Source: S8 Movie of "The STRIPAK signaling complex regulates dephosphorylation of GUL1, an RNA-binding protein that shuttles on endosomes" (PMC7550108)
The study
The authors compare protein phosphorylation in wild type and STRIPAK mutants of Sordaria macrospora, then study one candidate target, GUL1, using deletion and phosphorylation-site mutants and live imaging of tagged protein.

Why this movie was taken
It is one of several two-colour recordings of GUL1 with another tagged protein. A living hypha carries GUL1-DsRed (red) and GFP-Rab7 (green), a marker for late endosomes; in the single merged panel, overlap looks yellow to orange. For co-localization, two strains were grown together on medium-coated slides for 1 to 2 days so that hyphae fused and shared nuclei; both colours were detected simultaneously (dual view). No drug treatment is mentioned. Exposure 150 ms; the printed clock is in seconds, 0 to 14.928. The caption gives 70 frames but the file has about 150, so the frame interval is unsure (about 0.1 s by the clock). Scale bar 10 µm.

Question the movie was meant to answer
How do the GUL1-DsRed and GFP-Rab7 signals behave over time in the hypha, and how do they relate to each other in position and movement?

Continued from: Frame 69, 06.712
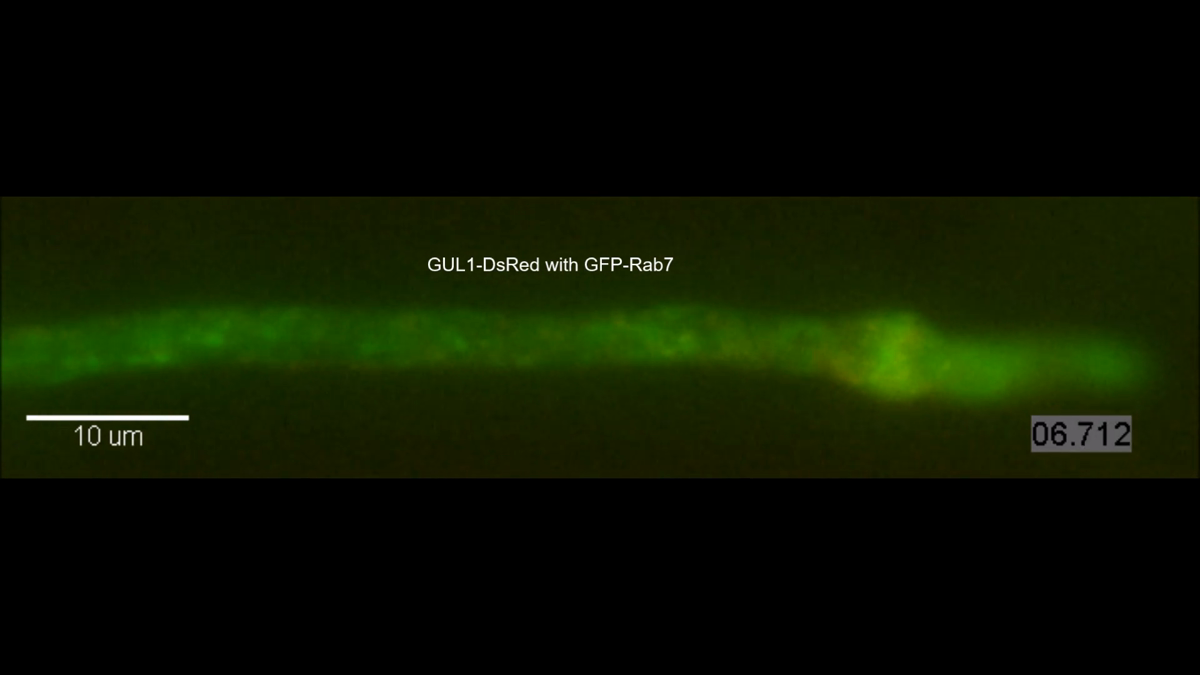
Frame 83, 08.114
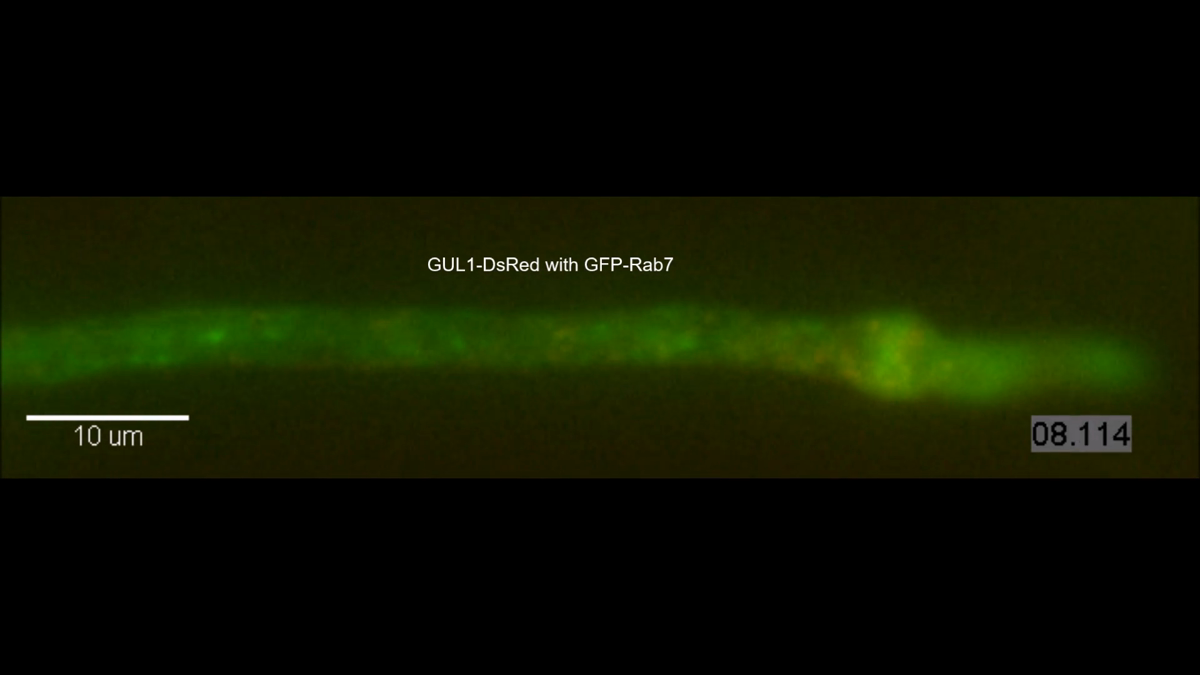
The hypha runs fresh GUL1 particles through mid-hypha, about 20 µm from the swelling, where spots are clear again by about 7.9 s. At least one arrival can be traced: a GUL1 particle leaves the mid-hypha Rab7-rich region and moves about 3.5 µm away from the swelling over the interval, at roughly 2.5 µm per second. A second, brighter particle follows in the same direction on a nearby line, covering about 3 µm. The spots between the Rab7-rich regions are therefore passing traffic, not particles gathering there. The DsRed-channel background rises at the same time, but net GUL1 does not, so the return is not simply a brightness change.

Far from the swelling, the compact Rab7 spot sharpens while keeping the place it has held from the start of the recording. A moving endosome would have left it long ago, so this is probably a docked late endosome or part of a slow vacuolar cluster. It has no GUL1 partner. GUL1 still borders the swelling, and the running particles leave the bright Rab7 compartments behind.

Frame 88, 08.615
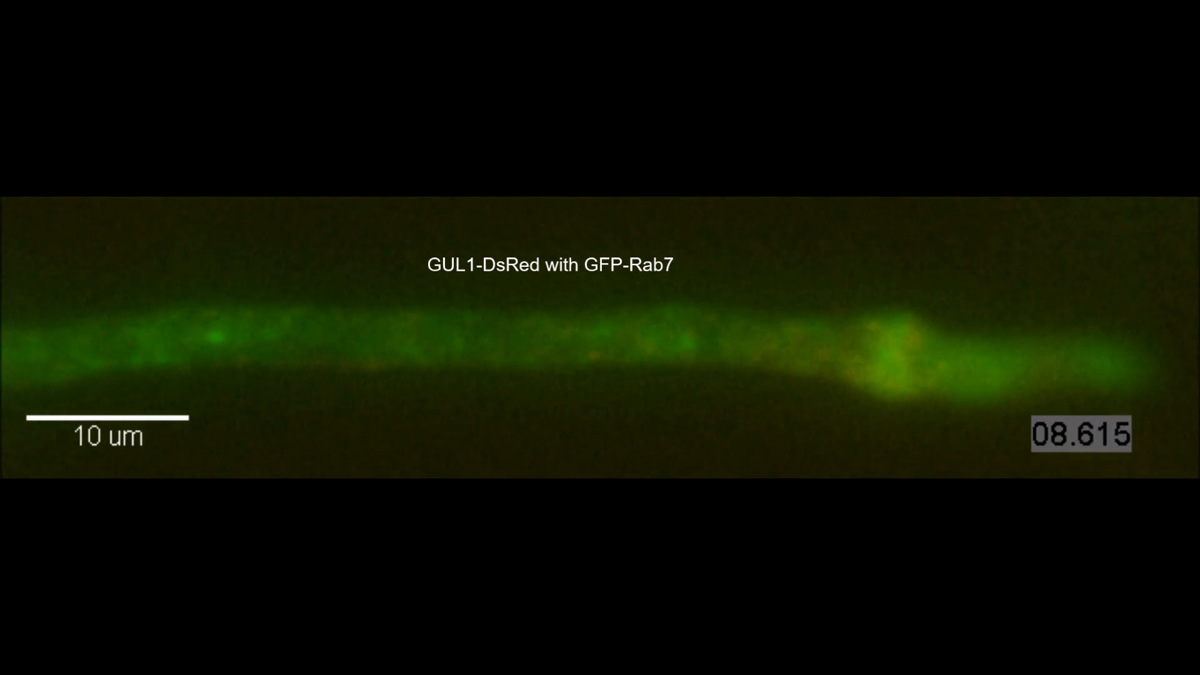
The hypha holds its larger Rab7 compartments in place over this half second while GUL1 particles keep running past them. The two GUL1 particles heading away from the swelling at mid-hypha each advance a further 1.4 µm, and in the far hypha another advances about 1 µm toward the swelling. The compact Rab7 spot far from the swelling stays put, as it has since the start, and still has no clear GUL1 partner.

The GUL1 spots between the Rab7-rich regions weaken by 8.6 s because some have moved on, with bleached DsRed making the rest harder to see. They were passing through, not lasting residents.

Nearby, Rab7 keeps its granular spots without following these GUL1 changes, which argues against a tight, stable link between GUL1 and these Rab7 compartments. GUL1 stays enriched beside the swelling.

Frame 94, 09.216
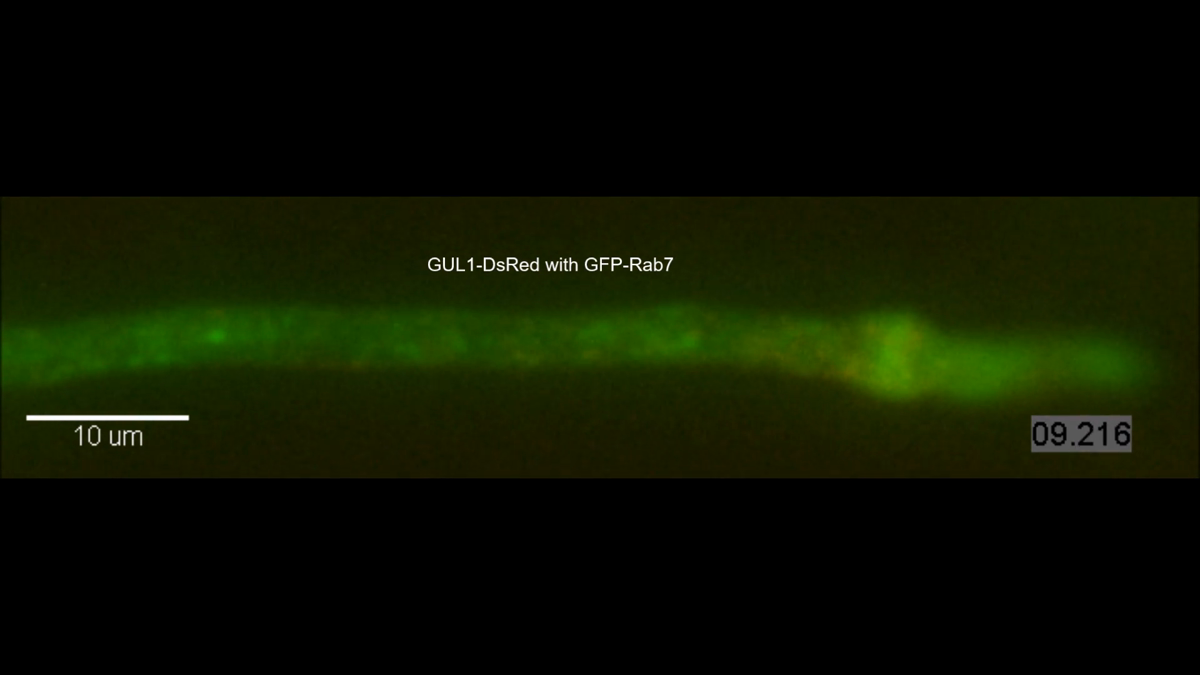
The hypha keeps its larger Rab7 compartments in place over these 0.6 s, while its GUL1 particles remain on the move. In the far part of the hypha, one GUL1 particle advances about 2 µm toward the swelling and another, fainter one on the cortex at mid-hypha advances nearly 3 µm the same way. The run that was carrying GUL1 away from the swelling at mid-hypha slows to a stop by about 9.0 s. Mixed running, pausing and opposite headings fit motor-driven transport with frequent stops.

The compact Rab7 spot far from the swelling has kept its position for over 9 s, so it is docked or part of a slow vacuolar cluster. It still shows no clear GUL1 partner.

GUL1 stays enriched beside the swelling, where its specks rearrange without the zone moving. Proximity to Rab7 persists there, but the GUL1 runs do not take bright Rab7 with them.

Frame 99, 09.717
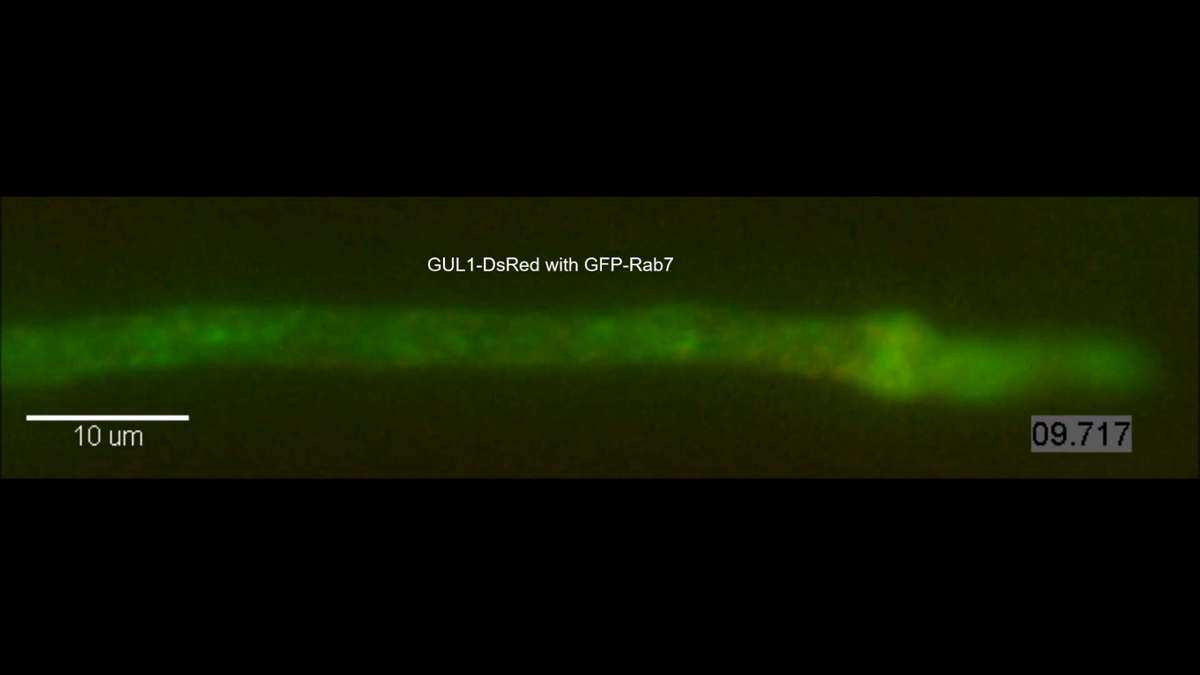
The swelling keeps GUL1 and Rab7 in partly separate places over this half second. Two small GUL1-rich patches stay on either side of a Rab7-rich band that crosses it, and a third GUL1 zone remains where the long hypha joins. Their brightness varies but their positions hardly change, so GUL1 is probably confined beside slow late-endosomal or vacuolar membranes rather than travelling on them. One of these patches is the shoulder patch I noted at 1.3 s, which has persisted since then while dimming with the rest of GUL1.

In the long hypha the picture differs, because GUL1 is still running. Two faint particles each advance 1.5 to 2.5 µm toward the swelling over the interval. The compact Rab7 spots far from the swelling and at mid-hypha hold their places meanwhile. The cell thus has a retained GUL1 pool at the swelling and a moving one along the hypha, and neither is bound visibly to the bright Rab7 compartments.

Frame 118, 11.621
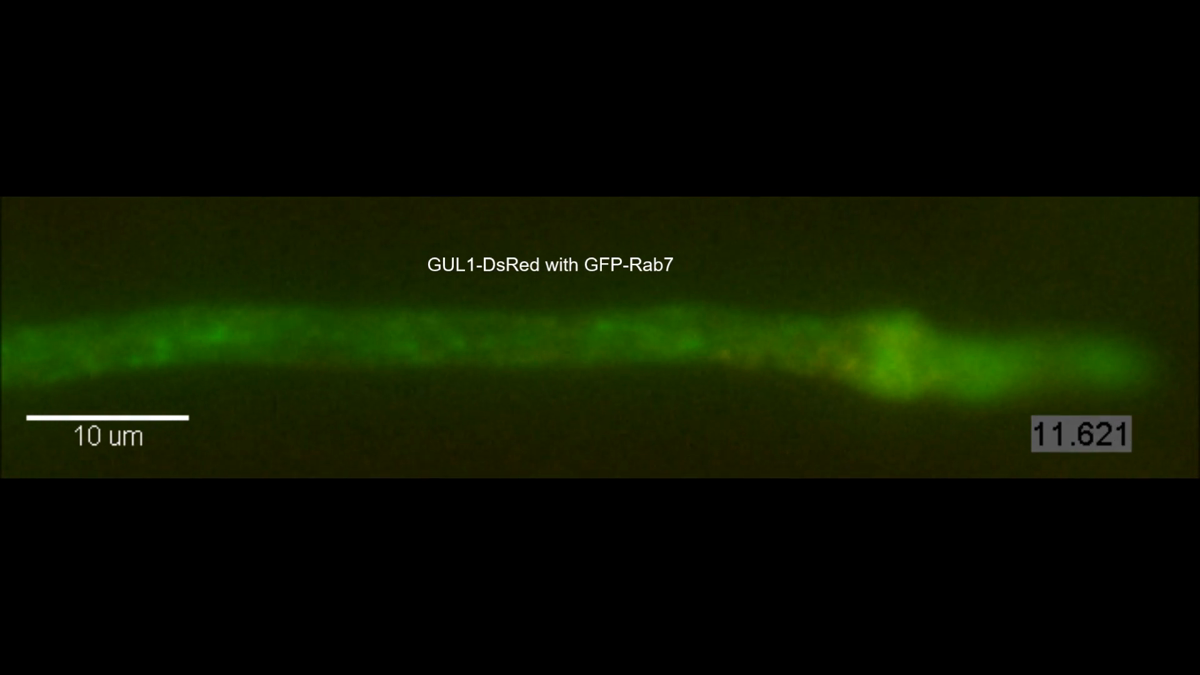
The hypha carries GUL1 over long distances during these 1.9 s while most Rab7 compartments stay still. One GUL1 particle on the mid-hypha cortex travels about 6 µm toward the swelling, another follows by nearly 5 µm, and from about 10.8 s a third sets off the same way on the opposite side. A particle in the far hypha moves about 4 µm away from the swelling. Runs of this length at 2 to 3 µm per second make directed transport far likelier than diffusion.

Far from the swelling, the compact Rab7 spot and a second one some 3 µm farther away both hold the positions they have kept for many seconds, and the spot in the mid-hypha Rab7 region does too. None has a clear GUL1 partner. One fainter Rab7 compartment does move, from about 10.0 s, at about 2 µm per second toward the swelling, and it carries little GUL1. Rab7 compartments can therefore travel, but separately from these GUL1 particles.

Beside the swelling, GUL1 specks become clearer by 11.6 s and spread over nearly 10 µm of hypha, where Rab7 is comparatively weak. GUL1 therefore probably gathers there without needing bright Rab7 compartments.

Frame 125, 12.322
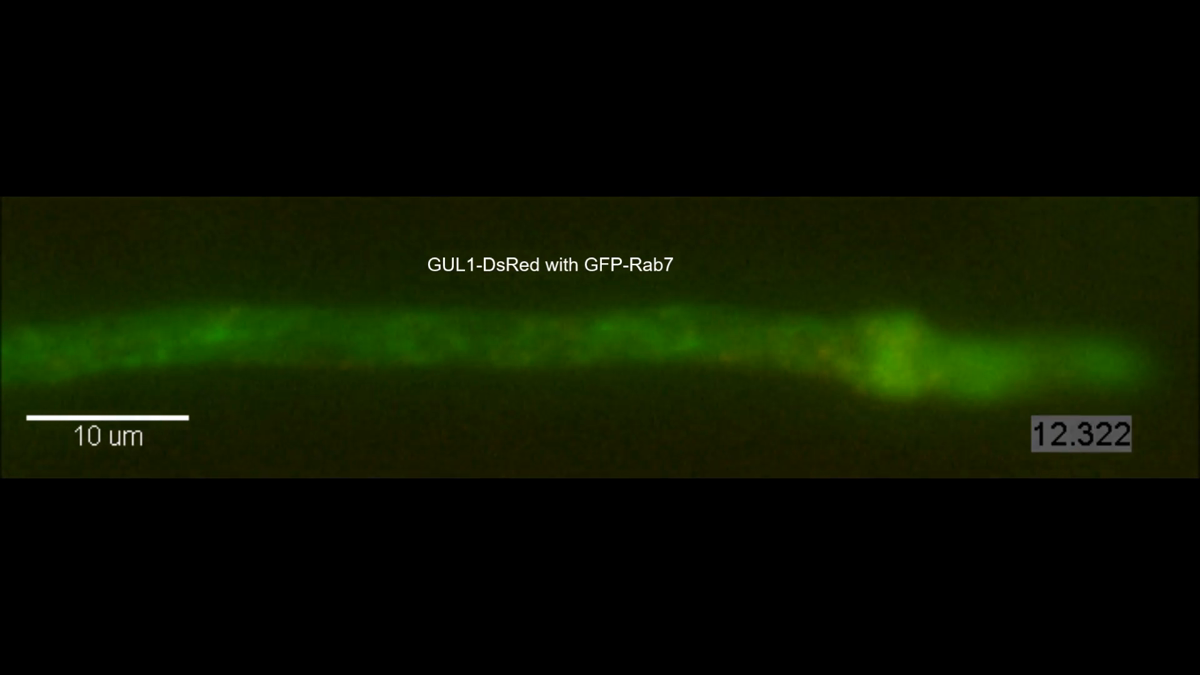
The hypha brings a travelling GUL1 particle to a halt at mid-hypha over these 0.7 s. The particle that had been running toward the swelling along the cortex covers its last 1.5 µm and stops by about 12.2 s, where a GUL1 spot then stays. Another particle on the opposite side moves about 1.3 µm the same way. The specks at mid-hypha, along the cortex and between Rab7-rich regions, are therefore at least partly traffic that arrives and pauses, which fits particles stopping on tracks or unloading, although no track is marked.

The Rab7 spots far from the swelling and at mid-hypha hold their places with little change in brightness, as expected of docked late endosomes or slow vacuolar elements. A fainter Rab7 compartment continues toward the swelling without clear GUL1 until about 12.3 s.

GUL1 remains enriched where the long hypha meets the swelling, though its specks look fainter and sparser by 12.3 s. No bright Rab7 compartment stops or moves together with the GUL1 particles.

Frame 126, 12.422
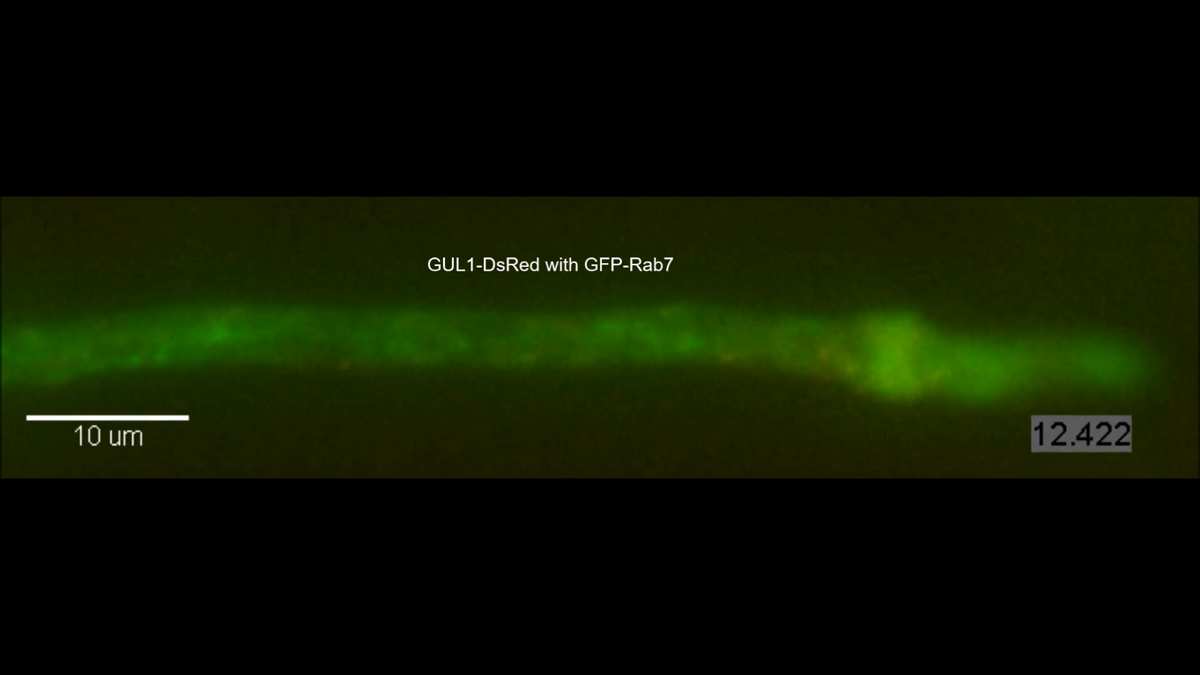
The hypha shows no resolvable transport over this tenth of a second, and its GUL1-rich and Rab7-rich regions keep their places. A small GUL1 patch just beyond the swelling, on the side away from the long hypha, stays at the same site beside a broad Rab7 region. This fits GUL1 briefly confined next to a slow late-endosomal or vacuolar compartment, but an endosome at the speeds known from other fungi would move only 0.2 to 0.3 µm here, so slow travel is not excluded.

Within the swelling, GUL1 is less distinct on the side facing the long hypha, while Rab7 remains strong through the middle. Where the long hypha joins, a few GUL1 specks near the cortex look clearer. These changes are no larger than the usual frame-to-frame variation, so they do not show particles passing between the two zones. GUL1 and Rab7 still share neighbourhoods without visible joint movement.

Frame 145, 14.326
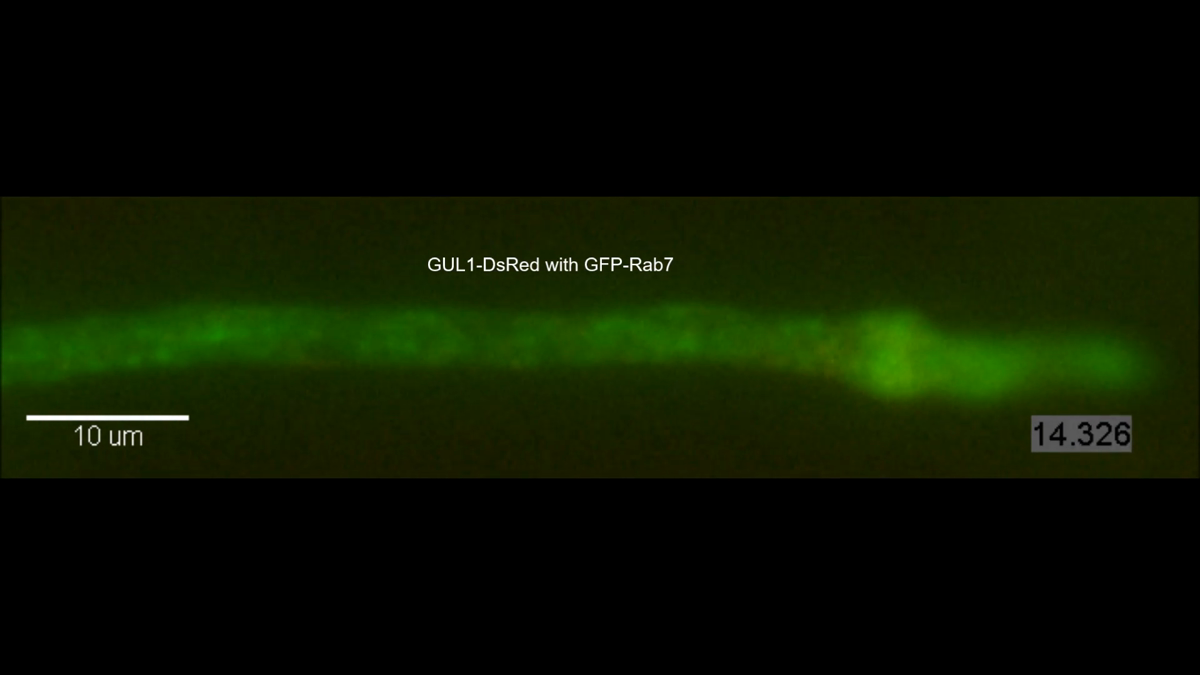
The hypha keeps its large-scale layout over these 1.9 s while some GUL1 particles still creep along it. One on the cortex at mid-hypha advances about 2 µm toward the swelling, and another in the crowded zone beside the swelling advances about 2.5 µm into it, at little more than 1 µm per second. Particles can therefore still enter the zone where GUL1 is enriched, which fits local retention fed by transport.

GUL1 specks beside the swelling are clearest from about 12.7 to 13.3 s, then weaken by 13.7 to 14.3 s without the zone moving, and mid-hypha specks follow the same course. Because sites many micrometres apart dim together, bleaching or a small focal change is likelier than coordinated departure. The small GUL1 patch just beyond the swelling also fades, so its confinement there is not secure.

Rab7 keeps its mid-hypha regions and the two blurred ones beyond the swelling in place, as expected of slow vacuolar or clustered late-endosomal compartments. They neither dim with GUL1 nor move with it, so this interval supports local proximity without shared transport.

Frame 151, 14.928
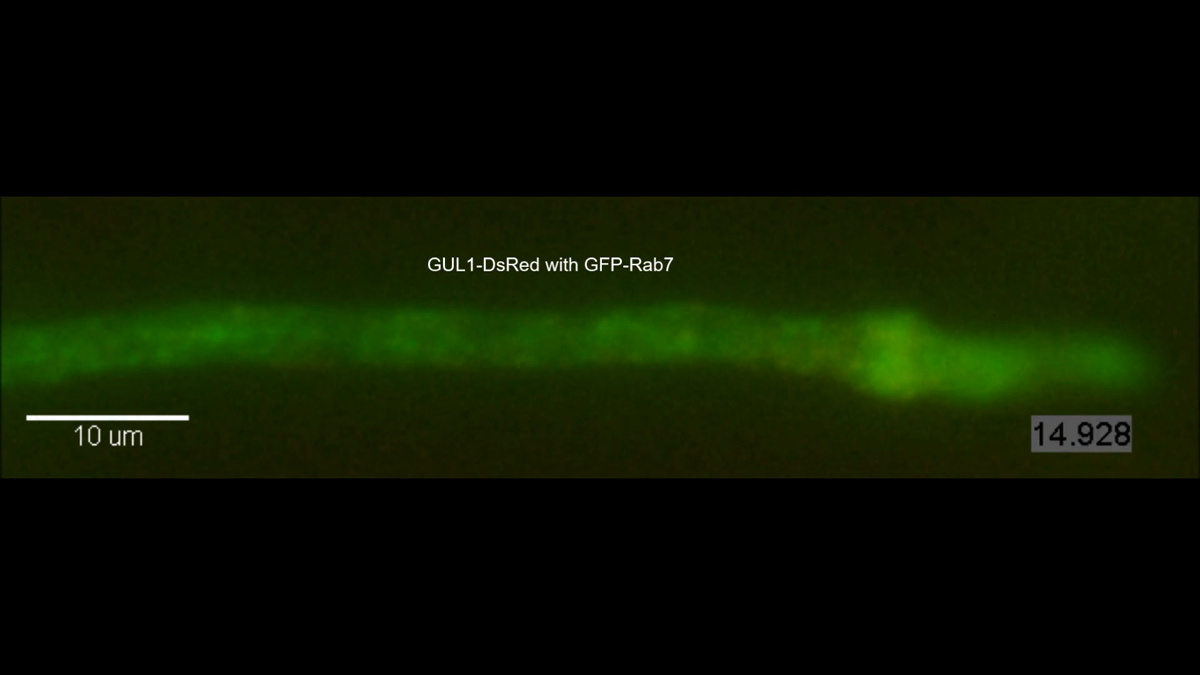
The hypha ends the recording with its large compartments where they were: the Rab7-rich regions at mid-hypha, their compact spots and the two blurred regions beyond the swelling hold position over these 0.6 s, consistent with slow vacuolar or clustered late-endosomal membranes.

GUL1 specks still crowd where the long hypha meets the swelling, in a zone that has kept its place for 15 s while individual specks changed. That fits local retention with exchange of particles. GUL1 elsewhere is now dim, about a third of its starting level, so runs are hard to follow; in the far hypha one faint particle still moves toward the swelling.

Overall, GUL1 particles shuttled along the hypha in both directions at about 2 to 3 µm per second by the clock, whereas most Rab7 compartments stayed still and the few that moved did so without clear GUL1. GUL1 and Rab7 share neighbourhoods, most in the thick swelling where overlap is weakest evidence. The faint Rab7-channel signal riding on GUL1 particles faded with DsRed, so it is better explained by leaked signal than by late endosomes carrying GUL1; a small true Rab7 share cannot be excluded.

